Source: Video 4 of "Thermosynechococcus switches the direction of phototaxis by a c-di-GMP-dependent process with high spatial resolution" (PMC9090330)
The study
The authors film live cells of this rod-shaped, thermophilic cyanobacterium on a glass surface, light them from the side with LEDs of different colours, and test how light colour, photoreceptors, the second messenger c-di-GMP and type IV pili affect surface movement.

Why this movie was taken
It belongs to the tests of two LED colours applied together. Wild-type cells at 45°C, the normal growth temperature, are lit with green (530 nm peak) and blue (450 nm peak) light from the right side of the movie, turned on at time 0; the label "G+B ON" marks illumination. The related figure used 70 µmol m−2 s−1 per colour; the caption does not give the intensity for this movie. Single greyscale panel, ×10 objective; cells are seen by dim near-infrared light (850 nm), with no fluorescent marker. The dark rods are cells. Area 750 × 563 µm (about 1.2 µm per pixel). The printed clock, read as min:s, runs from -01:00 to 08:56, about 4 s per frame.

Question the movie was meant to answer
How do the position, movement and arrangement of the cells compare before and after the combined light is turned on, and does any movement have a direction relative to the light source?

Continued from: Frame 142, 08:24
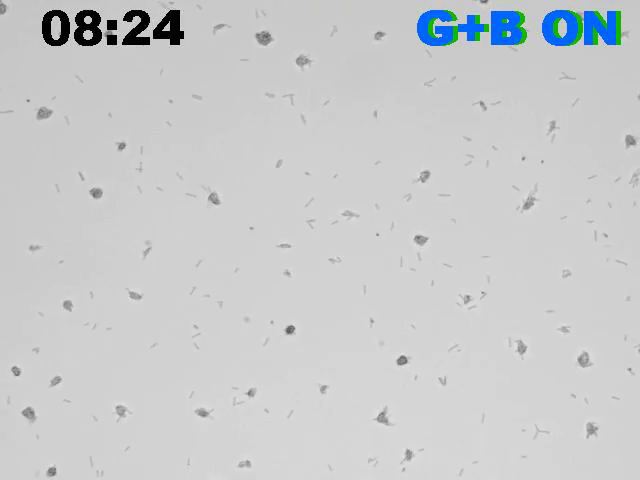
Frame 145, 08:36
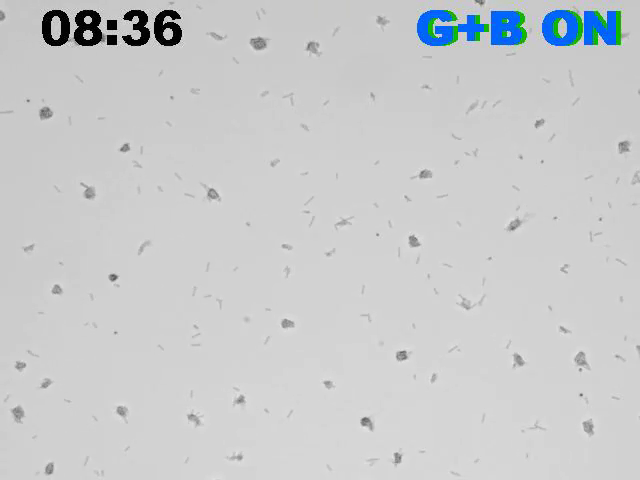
Most microclusters still edge away from the lamp, but the fastest moves are brief and often cut across the light axis. Left of centre, a pale clump advances about 13 µm in 8 s, then jumps roughly 20 µm in 4 s (5 µm/s), partly across the axis, and ends as a small dark body. A larger star low in the field waits 4 s, then covers about 15 µm as its rods draw in. Compaction may help align the members' pilus pulls.

One upper-edge cluster instead creeps about 17 µm toward the lamp over 8 s, then turns across the axis, so the bias remains statistical. Its long-stalled neighbour makes about 7 µm, so it was probably not firmly anchored.

Contacts remain flexible. The V-shaped pair barely moves for 8 s, then closes side by side as it shifts about 9 µm away from the light. Near the centre, a small group darkens into a spot and within 4 s lies flat as an L-shaped pair, again consistent with reversible tilting. Right of centre, a travelling group has settled among the three rods that had long stayed in place. It spreads flat there and briefly links to another rod, and the rod that used to rock is no longer separate, probably taken into the group; a held cell can apparently be recruited by passing neighbours.

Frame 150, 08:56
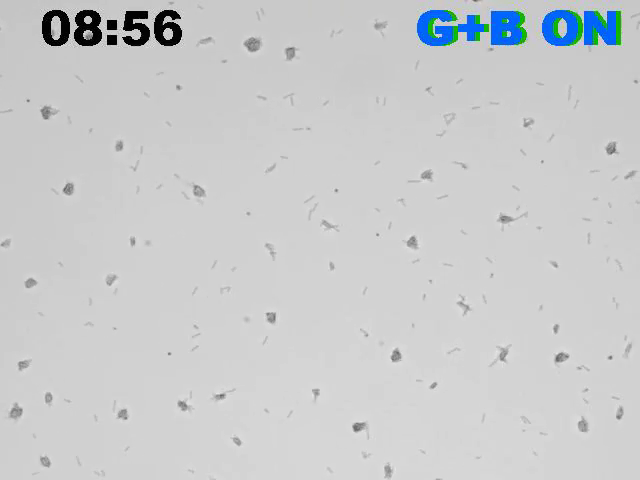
The cells end the movie as a reversible mix of travelling microclusters and scattered singles; after nearly 9 min of combined light, groups show negative phototaxis as a statistical bias. Left of centre, one cluster moves fairly steadily about 25 µm away from the lamp, drawing in a projecting rod. An upper-edge cluster instead makes little headway for 12 s, then covers about 23 µm in 8 s. Others, including a dark clump right of centre, make almost no net progress, so pilus pulls probably remain unevenly coordinated.

Left of centre, a small dark body opens into paler, flatter rods nearly on the spot, so grouping is still being remodelled. A single rod below it becomes a dark spot, lies flat, then darkens again near the same place, again supporting reversible tilting.

Microclusters are far more prominent than before illumination. Blue-driven c-di-GMP could favour this, but the movie measures neither c-di-GMP nor pili, and has no single-colour or mutant comparison.

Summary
*Thermosynechococcus vulcanus* is known to move by extending, attaching and retracting polar type IV pili. Here, scattered rods become mobile microclusters. In near-darkness (-01:00 to 0), about half of the isolated rods move within 4 s, without direction. Within 8 s of green and blue light, the dark spots that are probably pole-standing cells fall from about 25 to 5, and by 00:16 the share of cell area in groups has doubled to 43%, too soon for growth or new gene expression. Groups gain a bias away from the lamp at about 00:30-00:40; by 01:32 about nine in ten move that way, and groups also collide and fuse.

From 01:32 to 08:56, groups average 0.3-0.5 µm/s away from the lamp, in bouts with brief faster jumps. They pause, veer, briefly reverse, open and tighten again; larger groups are not slower. The dark low cluster covers roughly 180 µm from 04:04 to 08:56, about 0.6 µm/s. By the end compact clusters hold most of the visible cell area and small objects have fallen from about 400 to 120. Probably, pili pull members together and along while adhesion stays reversible.

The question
Arrangement changes clearly, from mostly scattered rods (-01:00) to many microclusters (04:04) and compact clusters (08:56). Position changes as groups move away from the lamp: no bias before light, about 75-95% of groups moving away in each interval from 01:16 on. Fixed spots and rods exclude stage drift. Cells still span the field, and visible cell area roughly halves with no build-up on one side, perhaps because clustered cells overlap or some leave.

Thus cells show negative phototaxis as a statistical bias, strong in groups and weaker in singles: about 60-65% of the steps of moving singles lead away, against about 50% before light. The study's other movies serve as controls. Green alone sends groups toward the lamp and blue alone gives clusters without direction, so this direction needs the combination. When green and blue are switched off, the drift fades within about a minute while clusters persist. The fast grouping at light onset also occurs in green alone, so blue-driven c-di-GMP is not its sole cause. Known c-di-GMP aggregation here is induced by blue light at 31°C and needs cellulose synthase [PMC5871770]; whether it holds these clusters at 45°C is unproven by this movie.

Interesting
1. Single rods alternate between dark spots and flat rods within 4-8 s (07:12-07:28, 08:56), and most spots vanish at light onset before partly returning by about 01:00. A companion close-up shows one rod repeatedly standing up and lying down, so confidence is high for singles and lower for groups, where overlap could contribute. The same drop occurs in green alone but not clearly in blue alone. Which receptor tips cells flat is unknown; test with green and blue onsets in photoreceptor and pilus mutants.

2. Clusters stop, start and reverse independently, and neither size nor compaction reliably predicts travel (05:20-08:36). The movements are clear; a tug-of-war between opposed pili is a guess. Test by tracking labelled cells and pili within clusters at higher speed, with traction-force measurements and retraction-motor mutants.

3. Some 30-40 objects hold position through any one-minute window, before and after the light. They are not all inert: in two trios of neighbouring rods, two stay fixed while the third pivots in place, and about 08:24-08:36 a travelling group settles on one trio and probably takes up its third rod. They could be inactive, strongly attached or dead, and the pivoting ones tethered at a point. Immobility is certain, cause unknown. Test with viability dye and pilus labelling, then change the light and see whether they restart.

